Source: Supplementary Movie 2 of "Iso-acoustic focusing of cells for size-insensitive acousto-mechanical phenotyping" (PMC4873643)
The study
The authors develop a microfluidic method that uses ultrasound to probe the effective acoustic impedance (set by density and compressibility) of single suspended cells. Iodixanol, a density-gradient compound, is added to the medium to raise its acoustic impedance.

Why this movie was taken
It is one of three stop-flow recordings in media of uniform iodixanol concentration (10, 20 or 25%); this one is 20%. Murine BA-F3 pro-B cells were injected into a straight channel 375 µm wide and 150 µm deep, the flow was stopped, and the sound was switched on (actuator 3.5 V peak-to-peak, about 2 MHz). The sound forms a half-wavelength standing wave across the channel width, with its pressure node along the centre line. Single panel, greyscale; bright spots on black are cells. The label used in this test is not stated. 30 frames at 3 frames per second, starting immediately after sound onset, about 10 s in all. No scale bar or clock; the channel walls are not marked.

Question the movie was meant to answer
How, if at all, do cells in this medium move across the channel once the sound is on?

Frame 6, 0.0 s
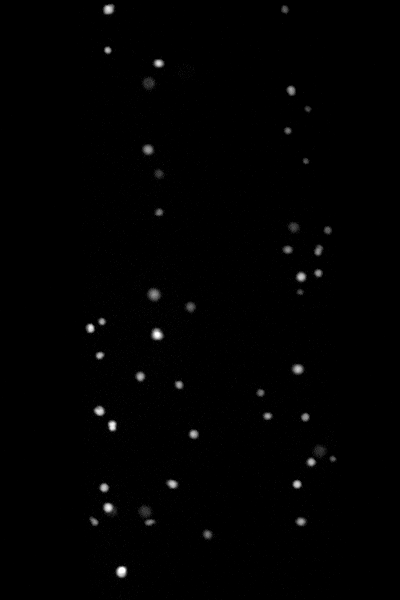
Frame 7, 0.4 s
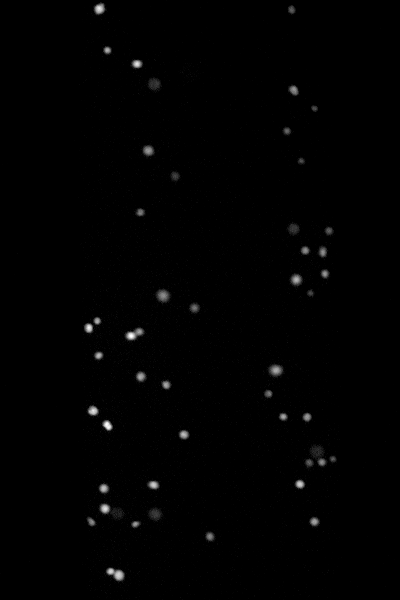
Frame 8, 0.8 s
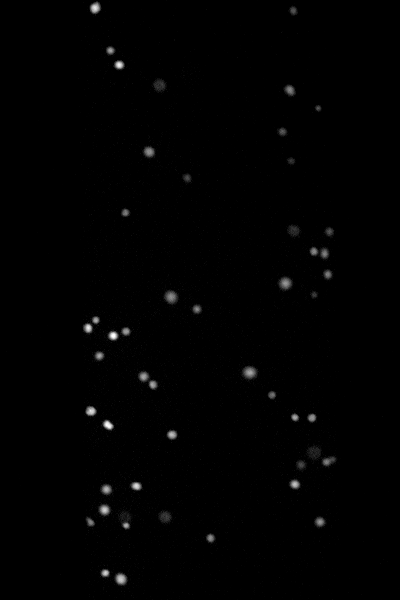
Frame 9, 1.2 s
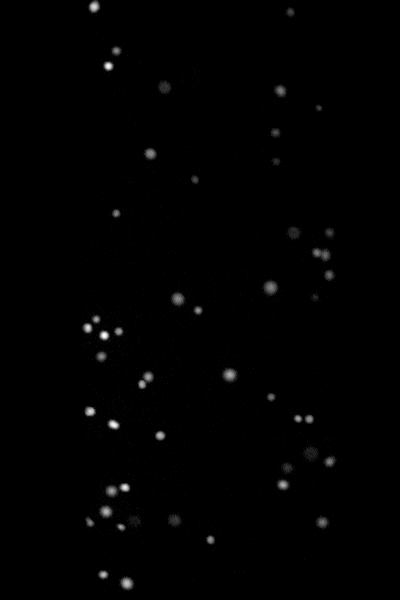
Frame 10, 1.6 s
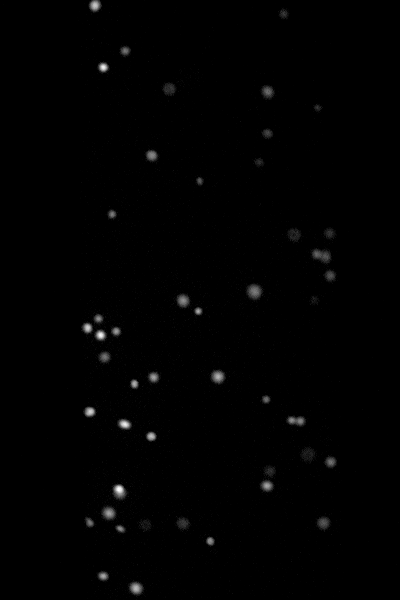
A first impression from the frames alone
Circling cells seem to turn in smaller loops on their second lap, as if spiralling toward the inside of a roll. Seen (approximate contact-sheet readings, scaled to half the 375 µm width): the joined pair first turns about 150 µm from the node at 0.4-0.8 s, turns again about 20 µm from the node near 4.6 s, and makes its next outer turn only about 85 µm out near 8.5 s. The small bright cell turns about 17 µm from the node at 1.6 s and about 108 µm out near 5.8 s. It then turns about 50 µm from the node near 9.1 s and is already heading outward again at 9.7 s, so the stall in note 14 was a fourth leg. The two swapping neighbours also make later outer turns (about 75-85 µm) closer in than their first (about 100-115 µm). Established: a passive tracer in a steady two-dimensional incompressible roll repeats a closed orbit. Inference: some weaker effect adds to streaming and shrinks the loops. Candidates are residual radiation force, hydrodynamic or steric exclusion from floor and ceiling, buoyancy, or slow three-dimensional drift. The notes treat the reversals as simple circulation. The shrinkage could carry the impedance information that reversals alone do not.

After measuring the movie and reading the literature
Circling cells turn inside their first loops
In one ten-second recording, all four cells or cell pairs that could be followed through two like turns turned further inside the second time as they circled in sound-driven flow; the cause is not settled.

In a medium tuned so that sound hardly pushes them, these cells ride the rolling flow the sound sets up. The first reader noticed that loops seem to tighten on the second lap. They do, in all four objects that make two like turns, all in one recording. The joined pair turns 150 µm from the centre line, then 20, then 85, and never overlaps another cell. The small bright cell's inner turn moves out from 16 to about 50 µm; its outer end cannot be compared. Two neighbours turn first at 102 and about 116 µm and later at about 75-86 µm, so swapping them cannot create the change. Five further tracks end before a second outer turn. In 10% and 25% iodixanol cells do not circle, so nothing replicates the shrinkage.

The cause is not settled. A plain steady roll fails: it was never the best forecaster in eight cells. In a four-roll model, radiation or vertical drift alone does not keep contracting successive laps, but radiation toward the node with drift off the starting wall does, at both ends. Fitted to whole tracks, that pair of effects is best in 6 of 8 cells, with a median error of 2.3 µm. But when only the early frames were fitted and the rest predicted, it was best in just 3 of 8, reversed the sign of the radiation force in two, and put the pair's second turn at 128 µm against 85 observed. Models with weakening flow were best in the other 5, and late outward speeds are about 0.37 of early ones at similar position and blur. Blur, the one measurement left out of the fits, does not separate radiation with drift from radiation with weakening (both 0.77). Axial creep already present before the sound was not modelled. I give radiation with drift about 40%, weakening flow about 30% and three-dimensional flow about 20%.

The paper reports oscillatory, streaming-dominated motion and plots the tracks with time collapsed; it does not compare laps. Later work on this kind of channel simulated spiralling paths for small beads under streaming plus radiation. What is left as new is a measured tightening in four near-neutral objects. Whether it carries impedance information remains open; longer recordings with tracer beads, calibrated depth and a monitor of sound strength would decide.

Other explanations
1. Flow weakening during the recording, with drift or radiation, about 30%. For: best forecast in 5 of 8 cells when both versions are counted; drift + weakening forecast late outer extremes of 105, 106 and 81 µm against 107, 103 and 75 observed in cells 43, 31, 13; constant-strength models mostly overshoot late; late outward speed is 0.37 of early at roughly matched position and blur (median of 13 cell pairs; blur is insensitive to depth near focus). Against: worse median forecast than radiation + drift; drift + weakening explains blur poorly (median R2 0.16). A uniformly weakening roll alone should only slow a closed orbit (theory). No independent record of sound strength exists.
2. Three-dimensional flow: axial drift through rolls that vary along the channel, about 20%, probably a contributor. For: defocused cells already move along the channel before the sound (median 0.89 px/frame, n=6, against 0.11-0.14 for sharp cells); axial speeds differ by region. Against: track 14 moves only 8 µm along the channel, yet streaming alone fits it badly, 21.6 µm. Not modelled.
3. Wall exclusion alone, about 3%: streaming-only runs include it and reduce the outer turn by at most 4 µm (171 to 167); moving the limit to 0.1 µm changes the full model from 104 to 106.
4. Buoyancy into the start wall with negative contrast, about 5%: contracts in simulation (182, 161, 150 µm), but full-track fits with drift into the wall are poor (median 15.9-22.1 µm) and often collapse to zero drift.
5. Tracking artefact or identity swap, below 2%: the pair never overlaps another cell.

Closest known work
Nearest: PMC7048738 (opened at matched passages; figures not viewed). Same: this kind of channel, four rolls in homogeneous medium, 3D defocus tracking at stop flow, and simulated streaming + radiation in which particles below 2 µm 'follow spiraling trajectories'. What is left as new: measured lap-to-lap turning points, in near-neutral cells rather than small beads.
PMC7655847 (opened): numerical streaming + radiation; small particles follow four vortices; a two-resonance vortex draws particles to a central point. No cells, no lap comparison in the passages read.
PMC7618173 (opened): thermoacoustic streaming with defocus tracking; related method only.
PMC4873643 (source, opened): circulation only.
PMC7143328, PMC8429439, PMC7074662: listings only, not opened. Work outside PubMed Central was not reachable.

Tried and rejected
Forecast test: no model wins clearly; streaming alone is worst (median 77.6 µm, best in 0 of 8), radiation alone 53.9 and drift alone 47.0 are also best in 0 of 8. First tracker thresholds failed on the other two movies, so they were judged by eye plus a blur count: blurred fraction rises 0.07 to 1.00 at 25% and stays about 0.3 at 10%; side-wall streaming could do this, so it does not prove drift. First optimiser did not converge and is superseded. Matching blur to another cell's predicted depth: own 0.91-0.98, others -0.37 to 0.97; cells 14 and 0 are interchangeable. Depths of wall-stuck cells rest on a model-based calibration and were not used. Early/late speed ratios of defocused cells scatter from 0.02 to 1.36 over 7 pairs and were not used. Not run: axial flow in the model, tracer beads, side-wall no-slip. The claim that the small bright cell makes smaller outer turns cannot be tested: it makes one.

